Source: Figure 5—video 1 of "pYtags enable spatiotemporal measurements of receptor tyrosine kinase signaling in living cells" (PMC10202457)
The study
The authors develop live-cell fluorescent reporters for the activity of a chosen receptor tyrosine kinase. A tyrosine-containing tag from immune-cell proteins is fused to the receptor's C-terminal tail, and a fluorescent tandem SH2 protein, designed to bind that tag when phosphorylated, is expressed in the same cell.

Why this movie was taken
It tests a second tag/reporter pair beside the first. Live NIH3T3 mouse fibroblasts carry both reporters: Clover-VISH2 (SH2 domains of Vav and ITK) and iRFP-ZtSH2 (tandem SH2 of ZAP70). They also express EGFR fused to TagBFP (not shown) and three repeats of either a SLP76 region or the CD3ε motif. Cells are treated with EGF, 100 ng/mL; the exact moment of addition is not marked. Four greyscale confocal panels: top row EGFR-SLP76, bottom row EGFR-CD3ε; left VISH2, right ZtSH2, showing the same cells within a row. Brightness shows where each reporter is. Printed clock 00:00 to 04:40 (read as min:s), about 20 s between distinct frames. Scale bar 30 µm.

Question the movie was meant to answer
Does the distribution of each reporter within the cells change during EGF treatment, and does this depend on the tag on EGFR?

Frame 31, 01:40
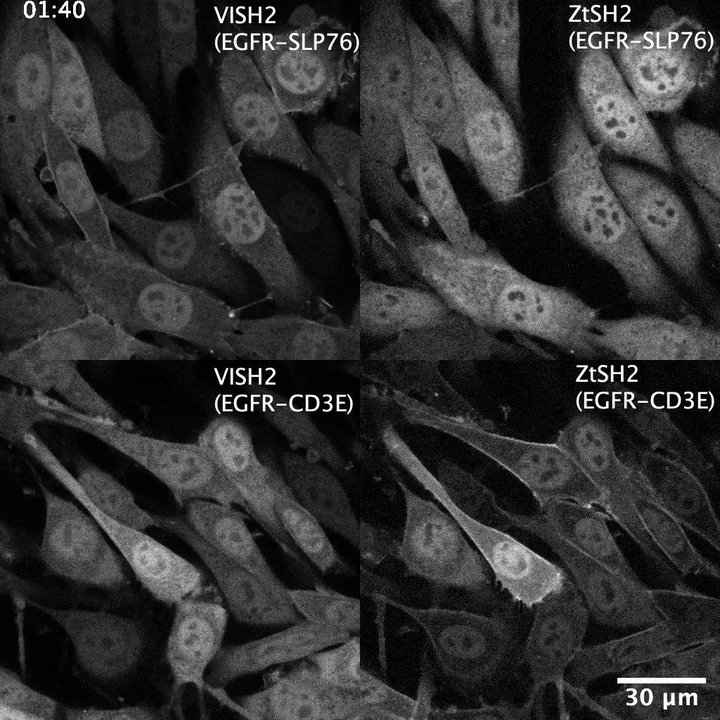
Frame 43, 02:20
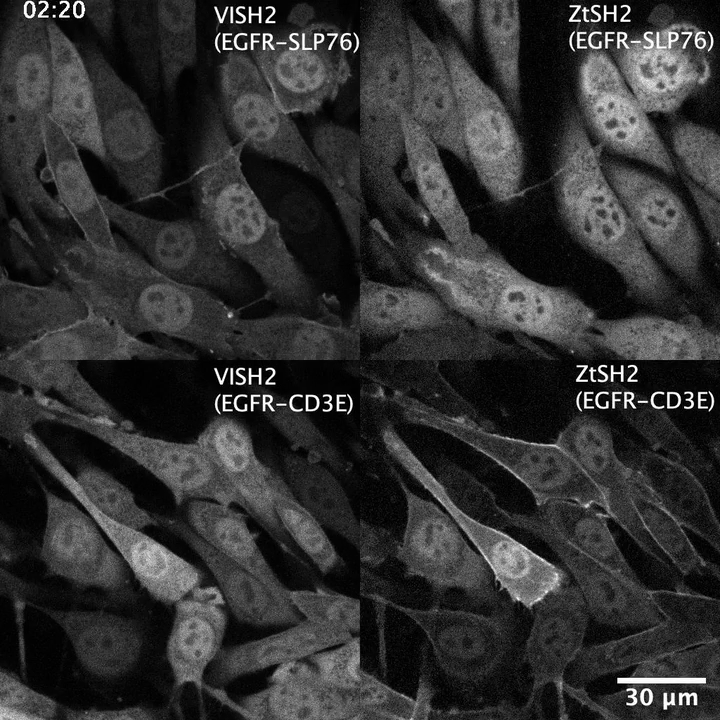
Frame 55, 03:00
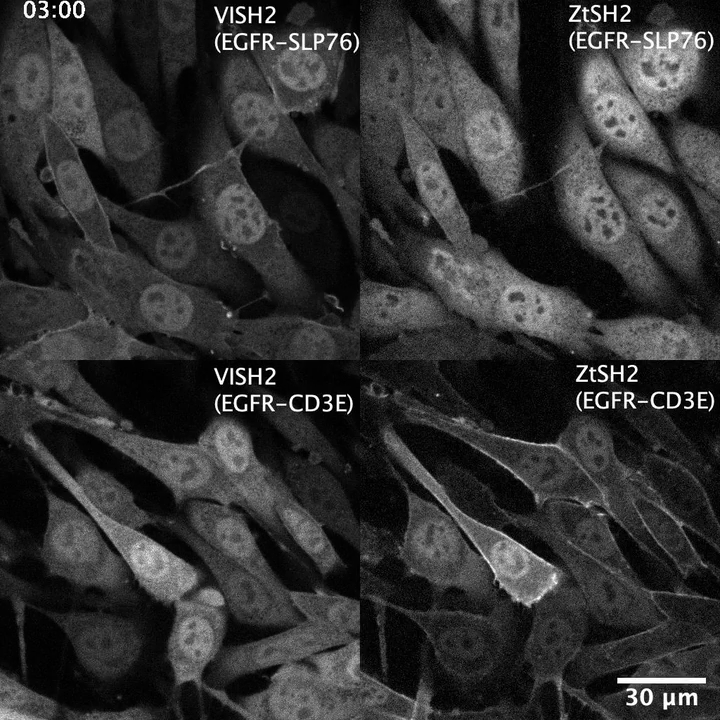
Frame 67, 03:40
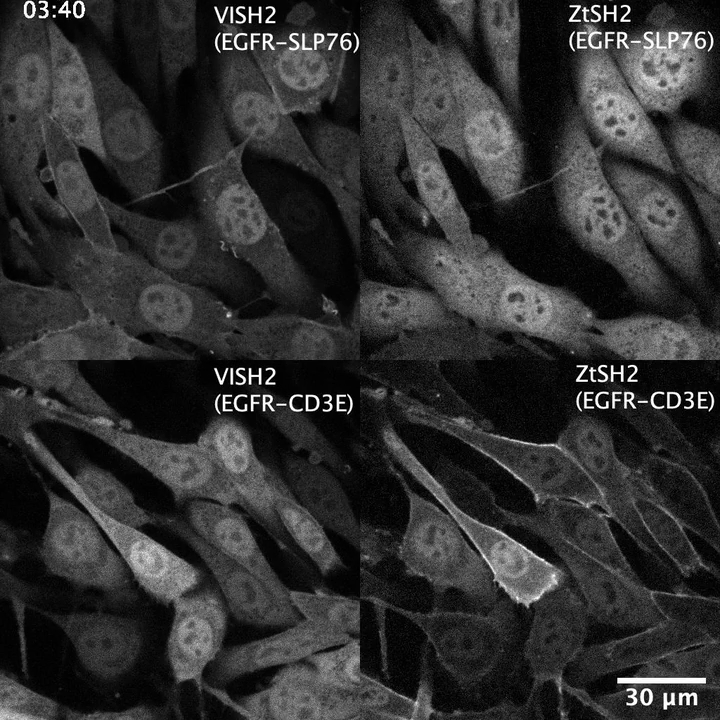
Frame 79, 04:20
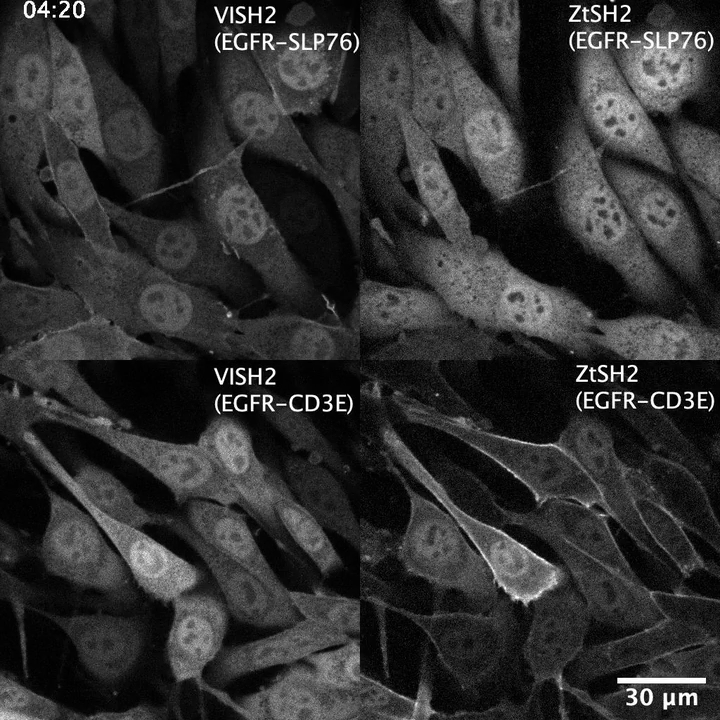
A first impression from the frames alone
A loop of folds closes inward within about a minute and leaves a lasting reporter-excluding spot. Seen: faint folds flank one end by 01:40, join into an irregular loop around a dark hollow by 02:20, narrow from 02:40 to a slit at 03:20, and leave a discrete dark spot from 03:40 to the end. Known: growth factors induce circular dorsal ruffles that contract and can seal into macropinosomes. Inference: this cell made one such ruffle soon after EGFR became active and swallowed fluid. The whole cycle runs while VISH2 stays bound at cell edges, so the actin response looks self-limiting rather than ended by loss of receptor phosphorylation. The reporter study did not set out to see this.

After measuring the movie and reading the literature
EGF-treated cell closes a ruffle, leaving spots
About 40 seconds after the receptor reporter responds in an EGF-treated dish, one fibroblast raises a folded ring that closes over about two minutes and leaves a lasting dark spot, which looks like the well-known circular dorsal ruffle swallowing fluid, though no actin or fluid marker was present to prove it.

What could not be tested comes first: these files hold no actin marker, fluid dye, z-stack, EGF-free dish or inhibitor, so sealing, fluid uptake and EGF as the cause are inferences. A proposed novelty, an active-receptor coat on the new vesicle, was tested and failed.

The observation itself is real, as one complete event in one cell of roughly ten in its field. In the elongated EGFR-SLP76 fibroblast, bright folds flank the region beyond the nucleus at 01:40, form a ring around a dark hollow by 02:20-02:40, narrow to a slit at 03:20 and leave a dark spot to the end. Fold contrast rises from 1.11 to 1.49 and returns to 1.15. The hollow shrinks from 15.2 to 2.0 square micrometres, then a spot of 3.0-4.2 persists with core signal down to 0.22 of its surroundings. Drift and bleaching do not explain this. Smaller dark spots also appear in the swept area, while control regions show no trend, but that count depends on the threshold.

The likeliest biology is a circular dorsal ruffle closing into a macropinosome. Folds appear about 40 s after VISH2 leaves the cytosol (68 to 53 grey levels; ZtSH2 unchanged). Other cells ruffle in the same minutes, and one, the top-right cell, also leaves a dark spot. Elsewhere the support is thin: one similar hollow by eye in Figure 5-video 2, unconfirmed by measurement, and no closing loop in the sampled frames of Figure 1-video 1.

The fold is not shown to be a hot spot of receptor activity. ZtSH2, which should not bind the tag here, marks it as strongly as VISH2 (ratio 0.42-0.45 at the fold, 0.45-0.46 in the body), as extra cytoplasm in the plane would.

That the ruffle ends while VISH2 stays cleared is seen, and sustained clearance is plotted in the paper. That the actin response is self-limiting is compatible but untested. Rings that contract and collapse unaided are published for NIH3T3 cells (PMC5481797), and EGFR uptake through circular ruffles is reviewed (PMC11507850).

The source paper mentions neither ruffles nor macropinosomes, and its Figure 5B shows other cells. The VISH2 rim around the main vesicle looked high against random positions, but 19-25% of dark spots elsewhere match it and the second vesicle shows the reverse. What remains is one well-filmed example of a known process; interest is low.

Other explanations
1) Ruffle that folded flat or left an unsealed pit: 0.09. For: single plane, no dye. Against: dark core lasting at least 1 min and several separate spots. 2) Focus or cell-height change bringing an existing contour and old vacuoles into plane: 0.05. For: the frame-to-frame difference jumps to 10.8 (otherwise about 8) and drift to 0.7 px at frame 19, so focus may have moved at EGF addition. Against: this precedes the loop by 40-80 s, neighbours keep their appearance, the ring moves inward over 2 min, control spot counts are flat. 3) Spontaneous ruffling not caused by EGF (concerns cause, not structure): cannot be excluded with a 40 s baseline and no EGF-free dish; NIH3T3 ruffles without added PDGF are published (PMC5481797). Several cells ruffling together favours a common trigger, which could also be the medium addition. 4) Specific reporter binding to the fold: not supported, the channels match. 5) Duplicate frames, drift or bleaching: do not explain it.

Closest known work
Nearest opened: PMC5481797 (passages). NIH3T3 circular dorsal ruffles expand, reverse near cell edge or nucleus, contract, collapse and form one or more macropinosomes; it also states that they internalize activated receptors. Same: cell line, course, several vesicles. Differs: no EGF, mostly no growth factor added, actin-labelled, no receptor-activity reporter. PMC11507850 (review, passages opened): EGF-induced ruffles, macropinocytosis and EGFR internalization through circular dorsal ruffles, citing Orth et al. (not opened). Abstracts only: PMC8355319 (ruffle closure by lattice light sheet), PMC4689489 (growth-factor macropinocytosis in mouse embryonic fibroblasts), PMC6304739 (macropinosomes as signalling units). Left as new: only that one such event was filmed beside an EGFR activity reporter, with a 40 s lag.

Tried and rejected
VISH2 rim on the new vesicle: looked high against random positions (percentile 0.94-1.00) but failed against matched dark spots and a second vesicle. Smaller spots: weak or no rim. Fill-holes hollow measure in a check returned zero at every frame, including 49 where the hollow is obvious; replaced by the connected dark-region measure of a check. Spot thresholds 0.12 and 0.16 were noisy: at 0.16 the rise is already 4 to 6-8 by frames 25-31 and at 0.12 there is no clear late rise, so the spot count depends on the 0.2 threshold. VISH2/ZtSH2 ratio in a check used a wrong background patch; replaced by a check. Spot trace in a check before frame 67 follows the search-box edge; not used. Hollow measure in Figure 5-video 2 was uninformative.

